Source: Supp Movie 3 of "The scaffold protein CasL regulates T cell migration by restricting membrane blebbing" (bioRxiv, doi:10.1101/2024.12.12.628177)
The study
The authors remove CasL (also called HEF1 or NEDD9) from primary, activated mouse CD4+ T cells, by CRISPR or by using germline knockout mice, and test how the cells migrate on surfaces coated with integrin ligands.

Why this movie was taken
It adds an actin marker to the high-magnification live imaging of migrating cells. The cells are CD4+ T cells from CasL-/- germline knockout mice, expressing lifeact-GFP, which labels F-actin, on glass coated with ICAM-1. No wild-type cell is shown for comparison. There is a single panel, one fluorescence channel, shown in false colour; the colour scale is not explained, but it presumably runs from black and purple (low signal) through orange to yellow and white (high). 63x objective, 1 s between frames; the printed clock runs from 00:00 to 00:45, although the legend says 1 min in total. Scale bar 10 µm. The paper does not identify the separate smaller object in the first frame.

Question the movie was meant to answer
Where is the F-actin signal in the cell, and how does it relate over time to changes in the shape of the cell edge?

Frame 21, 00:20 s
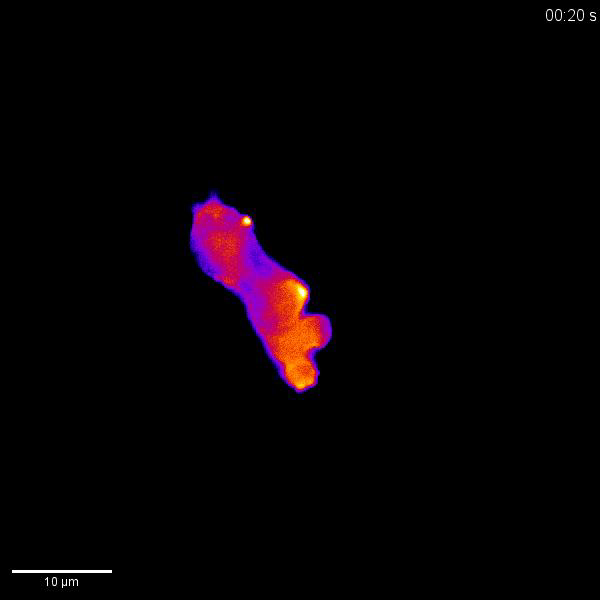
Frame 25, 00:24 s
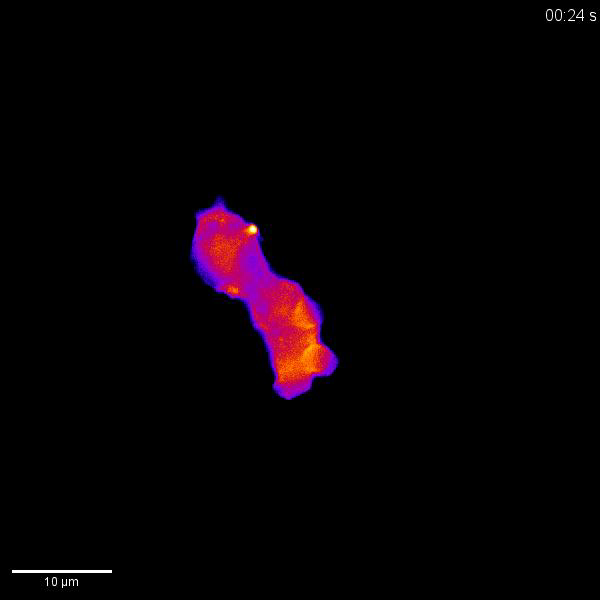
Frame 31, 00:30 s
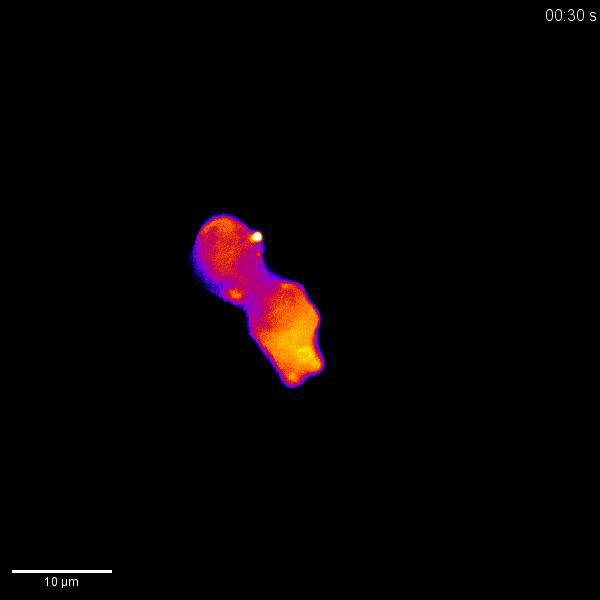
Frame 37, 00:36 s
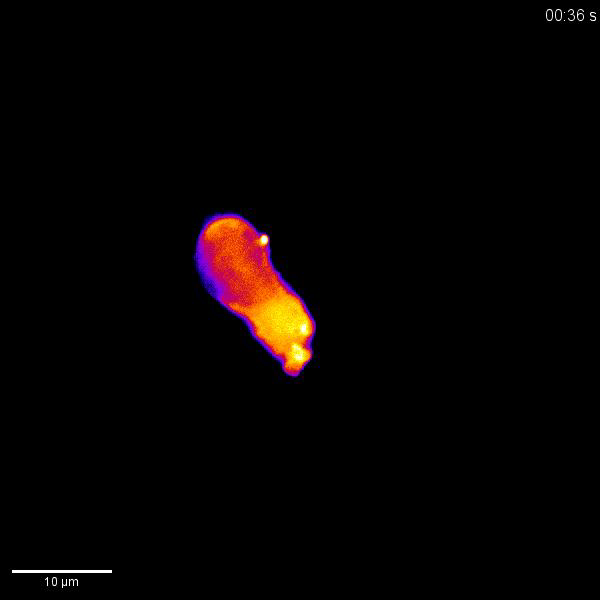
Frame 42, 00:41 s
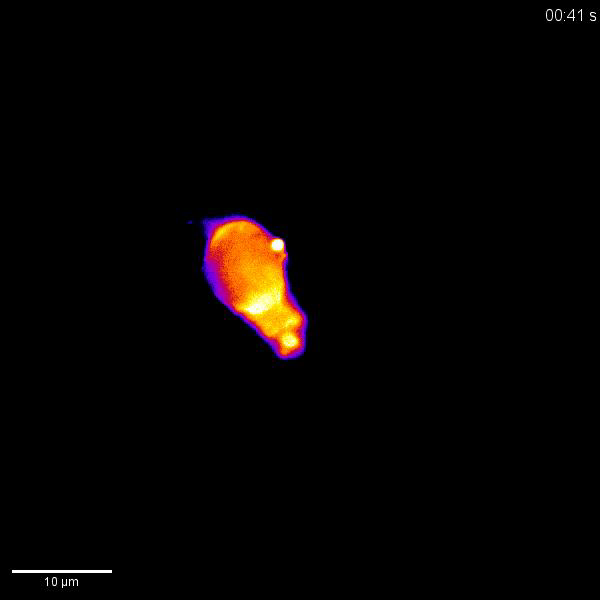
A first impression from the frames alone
The cell's contents reverse direction, emptying the tapered half into the far half. Seen: the signal's centre first moves toward the tapered end and then, from about 28 s, returns toward the far half. The far half's share of summed lifeact rises from about 41% at 30 s to 68% at 45 s, with under 10% change in the total (values from the earlier notes). Inference: because the total is nearly conserved, the signal was probably carried across by contraction-driven flow instead of being built separately in each half. A full reversal within about 20 s, with little net progress, suggests a cell in which both ends compete as front and rear. This would be an unstable polarity, not steady amoeboid crawling. Limits: one cell, 46 s, and lifeact is not a volume marker.

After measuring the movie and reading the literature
Blebbing T cell pushes its contents back
In one T cell lacking CasL, the actin signal first shifts toward the blebbing tapered end and then, within about 17 seconds, moves back toward the other lobe as the tapered end retracts and brightens; whether front and rear were exchanged cannot be told from this one cell filmed for 46 seconds.

A crawling T cell normally keeps one front and one contractile rear. Did this CasL-/- cell exchange them? The deciding tests, a cytosolic, nuclear or polarity marker and a longer movie, do not exist here. The one test of transport that I could run came out mixed.

The reversal itself is real, once, in 1 of 1 lifeact cells. Along a fixed axis the centroid moves about 2.5 µm toward the tapered end until frame 28 and then 2.7 µm back. It is not drift: the far tip stays put while the tapered tip withdraws about 4 µm.

The first description needs correcting. The 41-to-68% share depends on the dividing line: from frame 31 to 46 I get 39 to 63%, 28 to 33%, or 41 to 52% using half of the cell's own length, and area accounts for 64-85% of most of these rises. The total rises 8% in this window and 20% from frame 25, so conservation cannot prove transport. The tapered half does not fade as it empties; it becomes smaller and brighter.

Some transport is supported. Texture in and below the waist moves toward the far half at about 0.2-0.4 µm/s in parts of frames 28-40, and moved the other way in the far half in frames 24-28. At the waist in frames 34-40 it is 3.0 px/s where the summed signal requires 4.0. Elsewhere it is often too slow, and in frames 38-44 it has the wrong sign. The early shift has texture support only in frames 1-8. A bright edge spot, and later the far half, move against the signal shift.

High-pass images show a dim mottled oval that seems to pass the neck with the bright zone behind it. I infer that it may be the nucleus; that would match the authors' fixed cells, with phosphorylated myosin behind a deformed nucleus.

My reading is that the tapered end contracted and retracted, passing some material into the other lobe (0.6). Seen: retraction, condensation, directed motion near the waist. Untested: contraction as cause, CasL dependence, polarity. Ordinary rear retraction or collapse of a blebbing front fits at least as well as an exchange of ends (0.25). The 1 other untreated CasL-/- cell keeps one front and one uropod, and 0 of 4 other movies show a reversal, though none has lifeact.

The paper uses the movie only for actin-free blebs. Unstable polarity in blebbing, ROCK-dependent T cells is known (PMC2808253); what remains new is a single example. Interest is modest.

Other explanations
1. Ordinary rear retraction, far lobe the steady front, early shift passing blebs. For: far lobe ends broad with an actin rim, tapered end narrow and bright. Against: far lobe began as a small neck-joined knob; in f24-28 it was drawn toward the tapered end at about 0.2 µm/s, its tip retracting 1.2 µm (1.8 µm over f16-31). 0.35.
2. Failed step: far lobe is the uropod, the blebbing tapered front collapses, no exchange of polarity. For: fixed CasL-/- dumbbells with small rear lobe and neck, and movie 2. Against: the rear lobe swells to hold most of the cell. 0.3.
3. True polarity exchange or contractile oscillation (the reader's reading). For: centroid and texture motion both reverse. Against: a single reversal in 1 cell, no polarity marker, not seen in the 1 other untreated CasL-/- cell. 0.25.
4. Local actin assembly or loss in each half. For: unbalanced budget, and texture speed mismatched in several windows. Against: directed motion at the waist f31-40. As main cause 0.07.
5. Display, drift, focus or bleaching. Against: no repeats, no progressive loss, opposed motions within one frame. Focus or thickness may explain part of the 20% rise. As main cause 0.03.

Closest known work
NEAREST OPENED: PMC2808253 (passages). T cells with microtubules disrupted lose a stable uropod, bleb and turn often; ROCK inhibition restores polarity. Same: blebbing T cell with unstable polarity. Differs: drug, not CasL; no lobe-to-lobe shift in the passages read. Left as new: one example of such a shift in a CasL-/- cell on ICAM-1. Its reference list names Bornens 1989 (periodic oscillation of the lymphoblast cortex without microtubules) and Paluch 2005 (cortical breakage triggers shape oscillations): by title probably closer still, neither opened; a search for Paluch did not return it.
PMC7028084 (opened, passages): Arp3-low T cells bleb, lifeact enters about 1 s later, migration more confined. No bulk reversal in passages read.
PMC4328143 (opened, passages): contractility fluctuations trigger polarity with cortical flow in zebrafish progenitors; different cell, lasting polarization.
PMC3777879 (opened, passages): myosin-IIA around and behind the T cell nucleus, consistent with squeezing it through a barrier; differs: external pore.
PMC12148041 (abstract only): actomyosin waves compress and deform fly fat body cells. PMC10150694 (abstract only): competing fronts in neutrophil-like cells at channel forks.

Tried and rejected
Narrowest-point divider: jumps from s=10 to 54 px at f35-36. Automatic steepest-gradient border: jumps between borders; only f29-32, f36 and f40-46, which match a check by eye, were used, so the border track is selected. Lag-2 block matching: search capped at 4 px/s, so repeated at lag 1 with wider search. Near-conservation as proof of transport: total varies 20%. Texture speed as proof of bulk flow: agrees only in part, see observation. Bright edge spot as flow marker: moves -77 to -25 px toward the tapered end, including after the reversal, i.e. against the signal shift; identity unknown. Movies 1, 2, 4, 5 as lifeact controls: transmitted light only.

